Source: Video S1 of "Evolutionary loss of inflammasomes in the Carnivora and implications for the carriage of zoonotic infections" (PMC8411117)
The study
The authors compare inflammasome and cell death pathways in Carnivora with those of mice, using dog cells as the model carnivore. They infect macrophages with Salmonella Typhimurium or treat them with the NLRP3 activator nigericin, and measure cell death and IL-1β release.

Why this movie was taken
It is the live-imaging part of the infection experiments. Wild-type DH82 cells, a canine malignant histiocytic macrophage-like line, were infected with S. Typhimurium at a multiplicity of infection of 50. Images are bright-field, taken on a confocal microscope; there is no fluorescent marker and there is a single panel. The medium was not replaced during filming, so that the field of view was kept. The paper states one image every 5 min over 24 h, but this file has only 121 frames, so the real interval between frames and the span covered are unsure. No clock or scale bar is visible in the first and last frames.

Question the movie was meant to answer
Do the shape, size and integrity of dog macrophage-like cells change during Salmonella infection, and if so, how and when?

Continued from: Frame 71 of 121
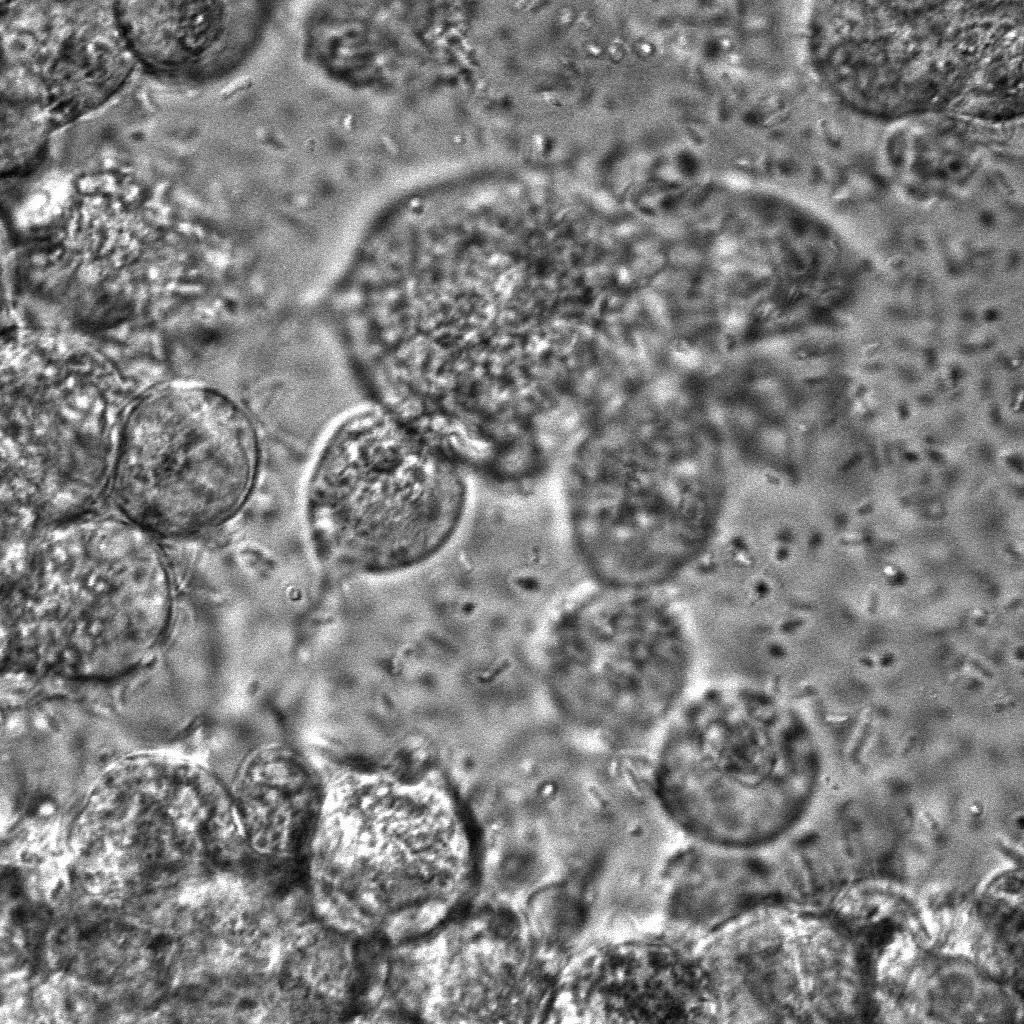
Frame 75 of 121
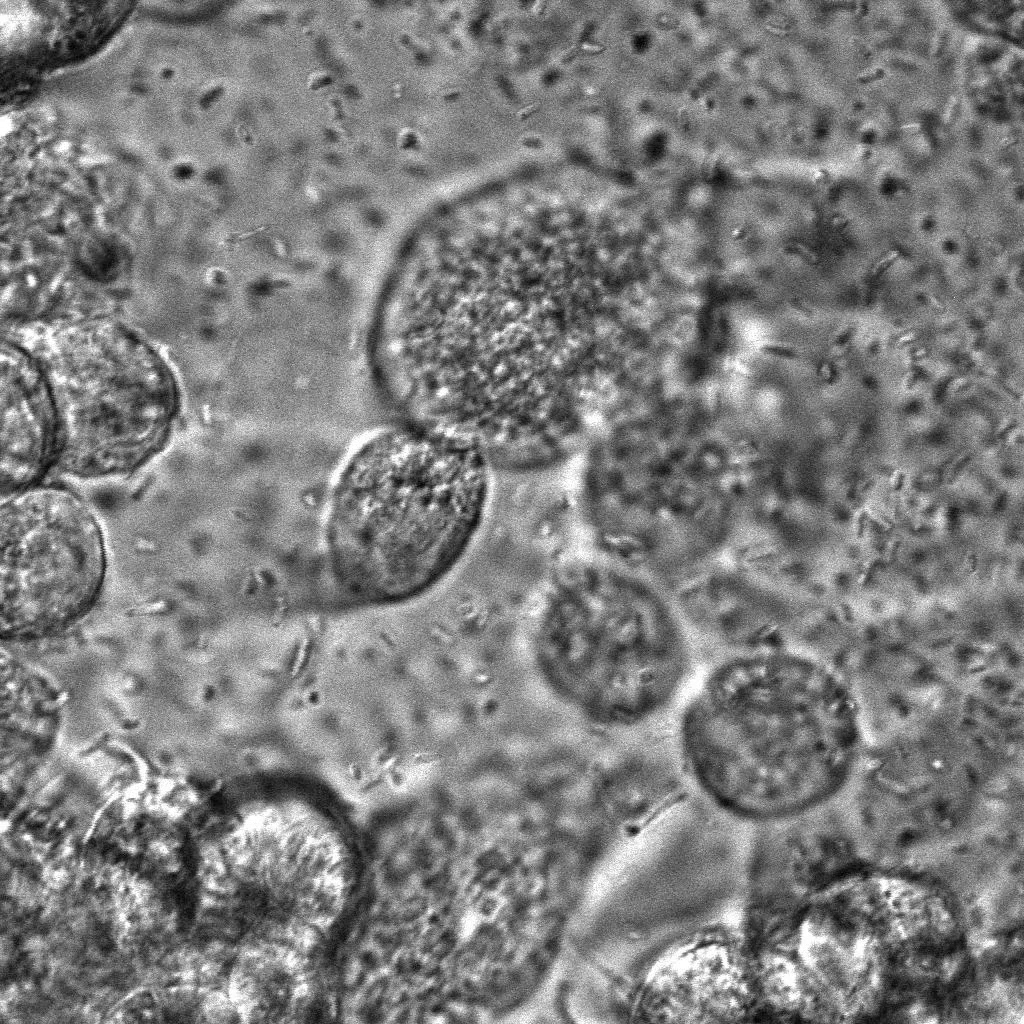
The macrophages are still under tension and still anchored, and the large central cell now relaxes into a rounder shape without widening. Its folded lower lobe smooths out within one interval and its point toward the neighbouring cluster is gone by the end, so that attachment probably let go. The teardrop cell's body becomes oval, as further cortical contraction would produce; only the base of its tail stays in focus and a faint dark process continues beyond it, so the far attachment may still hold. Straight-edged pale sheets come into view beside the lower clusters, either thin lamellae stretched between adhesions or whole flattened cells.

In the lower cluster, the bright cell's scalloped edge becomes a smooth dome in one interval, which weakens my suggestion of early blebbing. A clear crescent around a granular body shows briefly but does not last, so changing optical section is likelier than vacuolation.

The two lower free cells keep their borders and nearly their widths among plentiful Salmonella. The ragged granular mass remains borderless and now shows a dark round spot, perhaps a condensed nucleus, keeping it the best candidate for a dead cell.

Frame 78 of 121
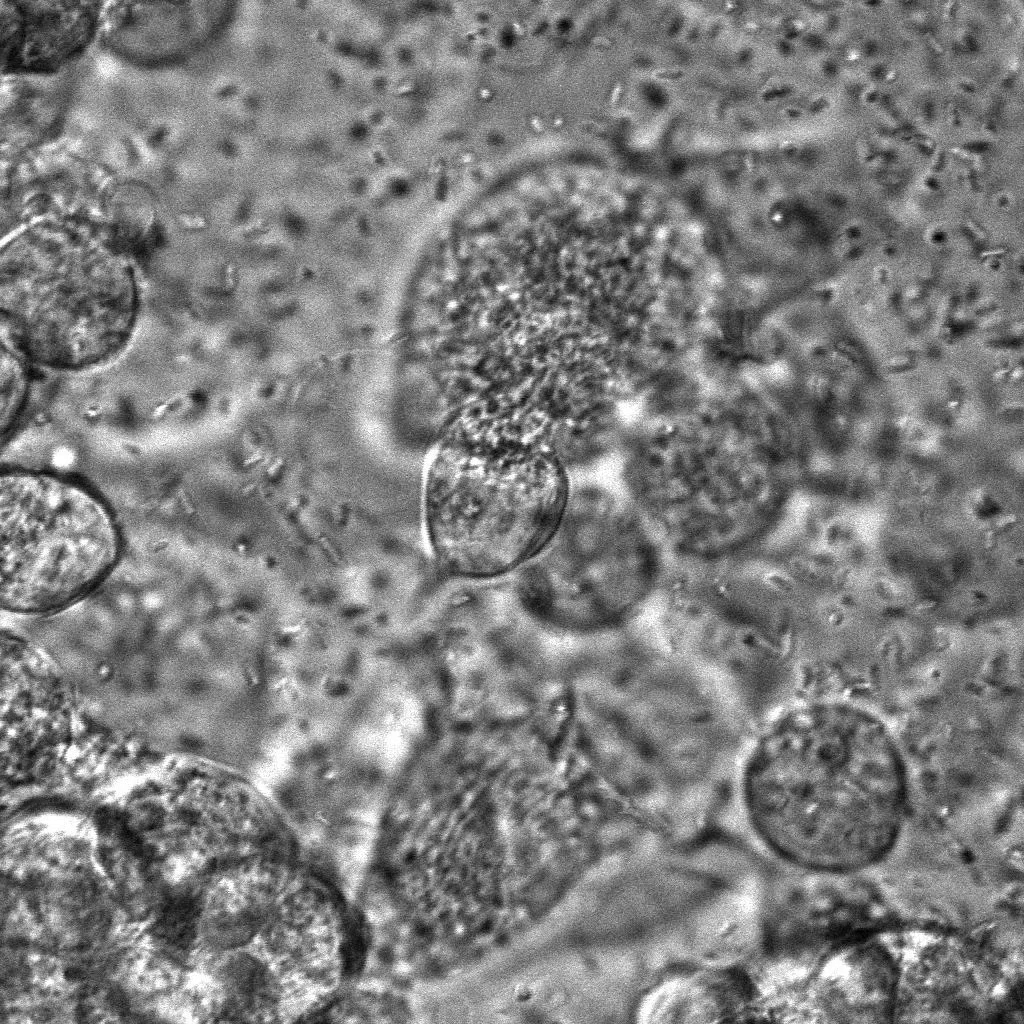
The macrophages are still bound to one another by stretched adhesions, and releasing them changes cell shape without visible rupture. In one interval the teardrop cell shows a long thread running out toward the lower-left cluster, then over the next two it shortens to a stub as the body rounds, probably through cortical contraction after the far attachment yields. The lower free cell is briefly squared off by a foot-like contact with the cells beneath, then becomes round again at nearly its former width.

The large central cell turns angular, then dome-shaped, lengthening toward the teardrop cell without a clear gain in width. Overlap explains the granular cap on its neighbour.

Beside the ragged mass, an intact cell slides in and a small clear sphere appears next to a dark spot. A bleb or membrane remnant would fit a dead cell there, though no lysis was seen. Salmonella remain abundant.

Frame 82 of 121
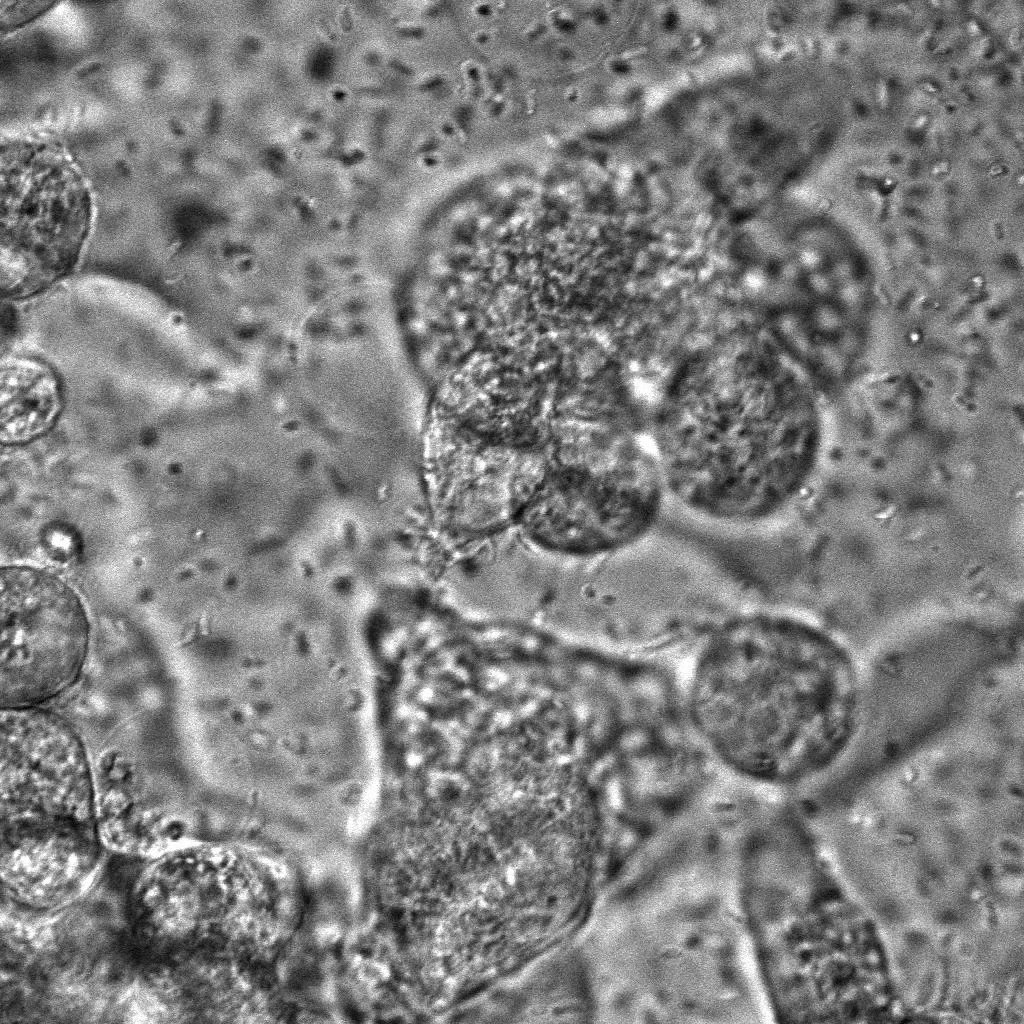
The macrophages below the gap show themselves to be anchored, spread cells under tension. The flat granular cell beneath the teardrop cell becomes well defined, with concave edges drawn between pointed corners, and an arm reaches the free round cell by the end. Contractile cortex pulling between adhesions makes such edges, although focus nearer the substrate helps reveal them. The round cell keeps its width, and the large central cell scarcely widens. A tapered neighbour accounts for at least part of that cell's apparent lengthening, so I overread that as its own shape change.

The teardrop cell tapers, rounds and stretches again, then crowds against its neighbours with fine fibres or attached rods at its foot.

Possible injury lies in the lower-left cluster: a smooth dome gives way to thin, nearly empty membrane arcs, then a compact dark granular body beside lobed debris. Blebbing or membrane lifting followed by shrinkage would fit, but overlapping cells could too. Salmonella remain abundant, without synchronous lysis.

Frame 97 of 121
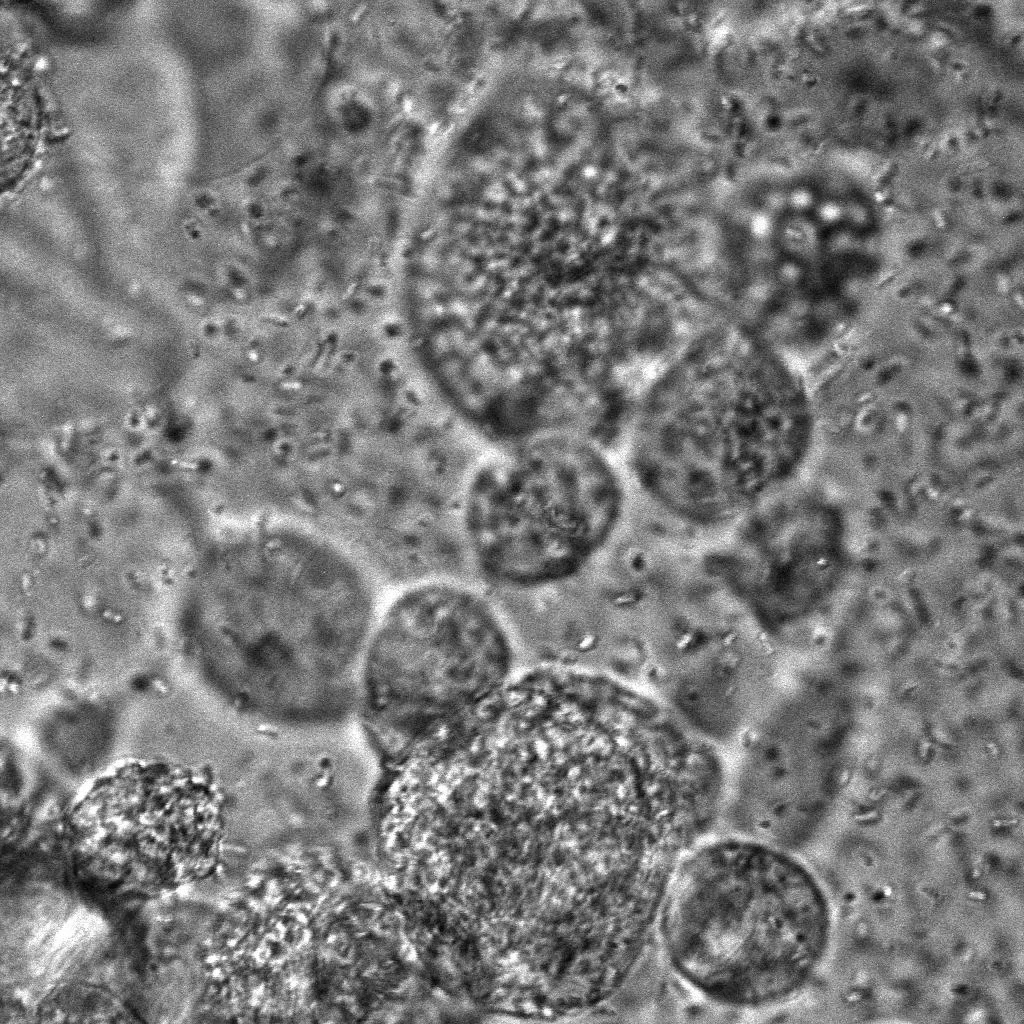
The spread macrophages are now giving up their adhesions and rounding, while water-clear membrane balloons mark others as probable casualties. Toward the left edge, a hair-thin spherical outline, clear inside apart from faint shadows, is wider than its intact neighbours from the first frame after the interval begins. Its outline widens by roughly a fifth over the next few frames; a second, larger one lies above it and a smaller one beside the central cell. Membrane lifted off a lytically injured cell by inflowing water would look like this, although a shifting optical section through a sphere also changes its apparent width.

The flat granular cell below the gap loses its pointed corners in the first few frames, leaving a beaded trail toward the cluster above, probably retraction fibres, then goes from oval to nearly spherical. Its outline widens as its length shrinks, so redistributed volume explains this as well as swelling does. Its left-hand neighbour contracts more slowly, from a faint spread sheet to a spindle and finally a thicker round body. Contractile cortex overcoming failing adhesions would do this; infection stress or spent medium may contribute, and mitotic rounding cannot be excluded.

The free round cell keeps its width. In the lower-left cluster, a compact granular cell shows a knobbly edge over several frames, from blebbing or attached bacteria. Salmonella remain plentiful.

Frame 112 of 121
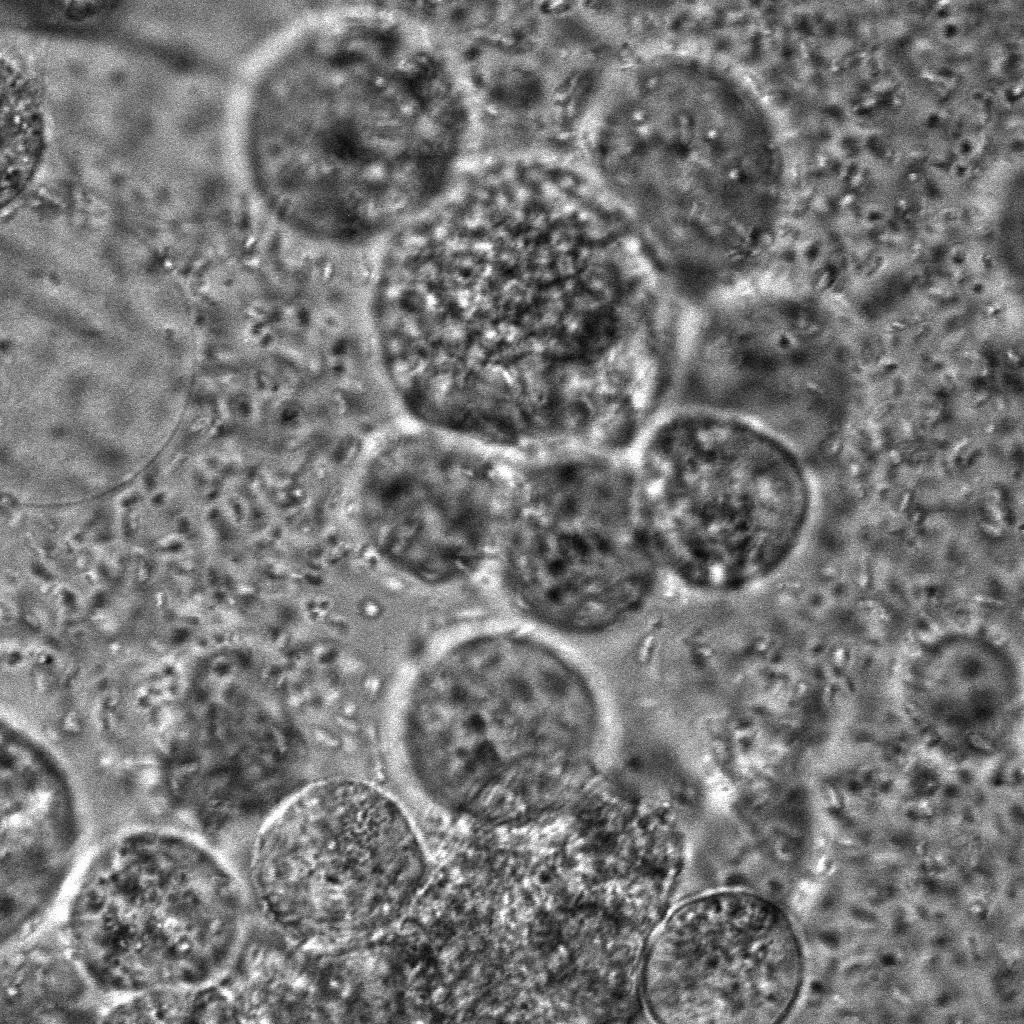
The macrophages now divide into rounded cells with sharp borders and a few that have probably lost membrane integrity. At the far left, huge pale spheres with hair-thin outlines persist, nearly twice as wide as a rounded neighbour, with few granules inside and Salmonella crowding outside. Water-filled balloons left by lytically injured cells would look like this, and the bacteria are largely kept out of the interior. Above the large central cell, a flat, polygonal cell draws in its corners within a few frames and becomes a sphere, as failing adhesions let cortical tension round it.

Below the gap, the big granular cell keeps a smooth rim until late, then shows a ragged, flattened upper edge with granules fringing it. Rupture is plausible, but the pale cell above overlaps it.

That pale cell, the one I saw round up from a spread sheet, is drawn out early and then rounds into a sphere again, so its rounding was reversible. The large central cell becomes rounder without widening, and by the end a light crescent opens inside its lower edge. Salmonella are clearly denser, by about two-fifths per area over the interval, which is probably growth, yet many cells still keep continuous borders.

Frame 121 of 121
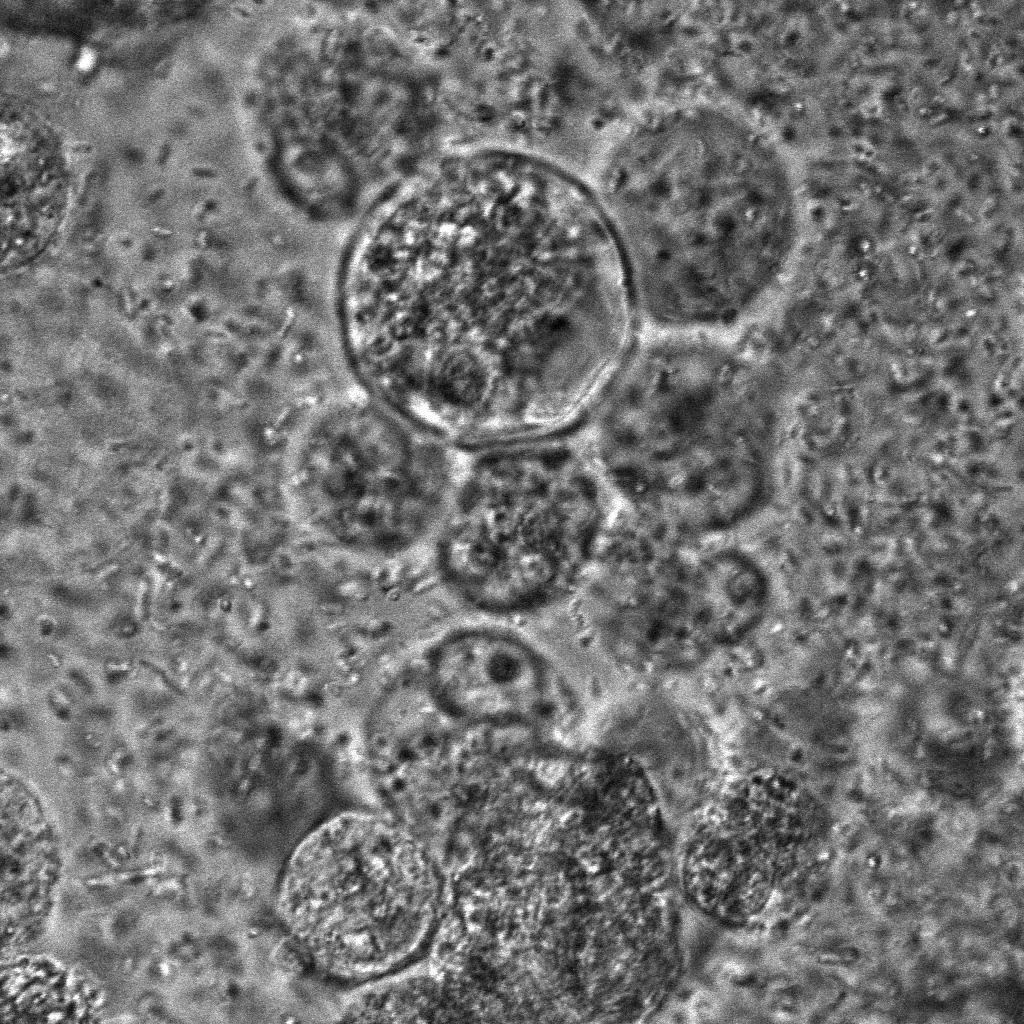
Several macrophages now lyse within a few frames of one another, the clearest evidence yet of membrane failure. The free lower-right cell holds a constant diameter and smooth rim until, in a single interval, the rim is gone and a shrunken, ragged granular body remains. In that same interval the granular cell at the lower right of the middle trio, which had dimmed and gathered bright beads along one side, becomes a faint granular patch around a round nucleus with a visible nucleolus. The upper-left cell loses its rim over about three frames, exposing a similar nucleus, and the pale cell below follows. Cytosol leaking through a failed membrane would lower contrast and expose the nucleus in this way.

Focus cannot be the whole cause, because other neighbours keep sharp rims and constant widths in the same frames. The free cell did not swell before its rim failed. Whole, unfragmented nuclei favour lytic death over classical apoptosis; late pyroptosis, or necrosis from bacterial overgrowth and spent medium, could produce it.

The large central cell keeps a sharp outline without widening, but its granules coarsen and draw away from one side, leaving a clear rim, so it may be failing too. The big lower granular cell again shows a definite edge, weakening the rupture I suggested there. The far-left balloon fades by the end, through collapse or defocus.

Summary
DH82 macrophages meet Salmonella by engulfment and bacterial invasion. In mouse macrophages, injected or leaked bacterial proteins can trigger NAIP–NLRC4, caspase-1 and gasdermin D pores, with pyroptotic morphology by about two hours (PMC6505044). The span is 10 h at 5 min per frame, or 24 h if the frames cover the stated duration.

The cells began as a crowded layer. By frame 15 (1.2–2.8 h) many had rounded and loosened, mostly with intact borders. By frame 29 (2.3–5.6 h) they had withdrawn into clusters. One cell blebbed and disintegrated at frames 32–35. Until about frame 97 (8–19 h) many cells kept their volume while stretching, rounding and releasing adhesions, presumably through actomyosin contraction; clear membrane balloons appeared from frame 83. Salmonella density in the medium was roughly level from about frame 23 to 97, then rose by about two-fifths by frame 105, probably through growth. At frames 116–121 (9.6–24 h) several cells lost their rims within a few frames and exposed whole nuclei.

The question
Partly answered. Shape changes early: cells round, separate and sometimes stretch again (frames 1–29, 75–110). Size changes little in most cells that could be followed. One early cell widened by about a fifth and lost its outline, but its fate was not traced (frames 3–8); another widened by about a tenth or slightly more and recovered (frames 19–45). Integrity is largely preserved until late, with single deaths before that and the clearest lysis at frames 116–121. This argues against rapid, synchronous pyroptosis and would fit weak NAIP–NLRC4 signalling in dog cells. It does not identify the pathway: infection of individual cells, slow pore leakage and IL-1β release are invisible, a continuous outline does not prove a sealed membrane, and the movie has no uninfected control. Late death could reflect bacterial overgrowth or spent medium.

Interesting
1. The best-followed late casualty kept a constant diameter and then lost its rim in one interval, together with a neighbour (frames 118–119); neighbours in the same frames stayed sharp. Nuclei stayed round, with nucleolus-like bodies. This suggests lysis without prior swelling or nuclear fragmentation; moderate to high confidence for the loss of rim, low for the cause. Propidium iodide, LDH release and blots for gasdermin D, gasdermin E and caspase-3, with caspase inhibitors and fresh-medium controls, would separate pyroptosis from necrosis.

2. One earlier death looked different: large smooth blebs, then a borderless granular patch (frames 32–35). Mouse macrophage-like cells lacking gasdermin D bleb and activate caspase-3 after Salmonella infection (PMC6505044), so a comparable apoptotic route is possible in dog cells. It is one cell; moderate confidence in the blebbing, low in the route. Annexin V, a caspase-3 reporter and caspase-1/4-deficient DH82 cells would test it.

3. Rounding and detachment precede visible lysis by hours and can reverse. Infection may weaken adhesion or alter cortical tension without committing cells to death. I am confident of the rounding, but not its cause. Uninfected, heat-killed and SPI-1-mutant controls, with LifeAct and paxillin reporters, would test it.

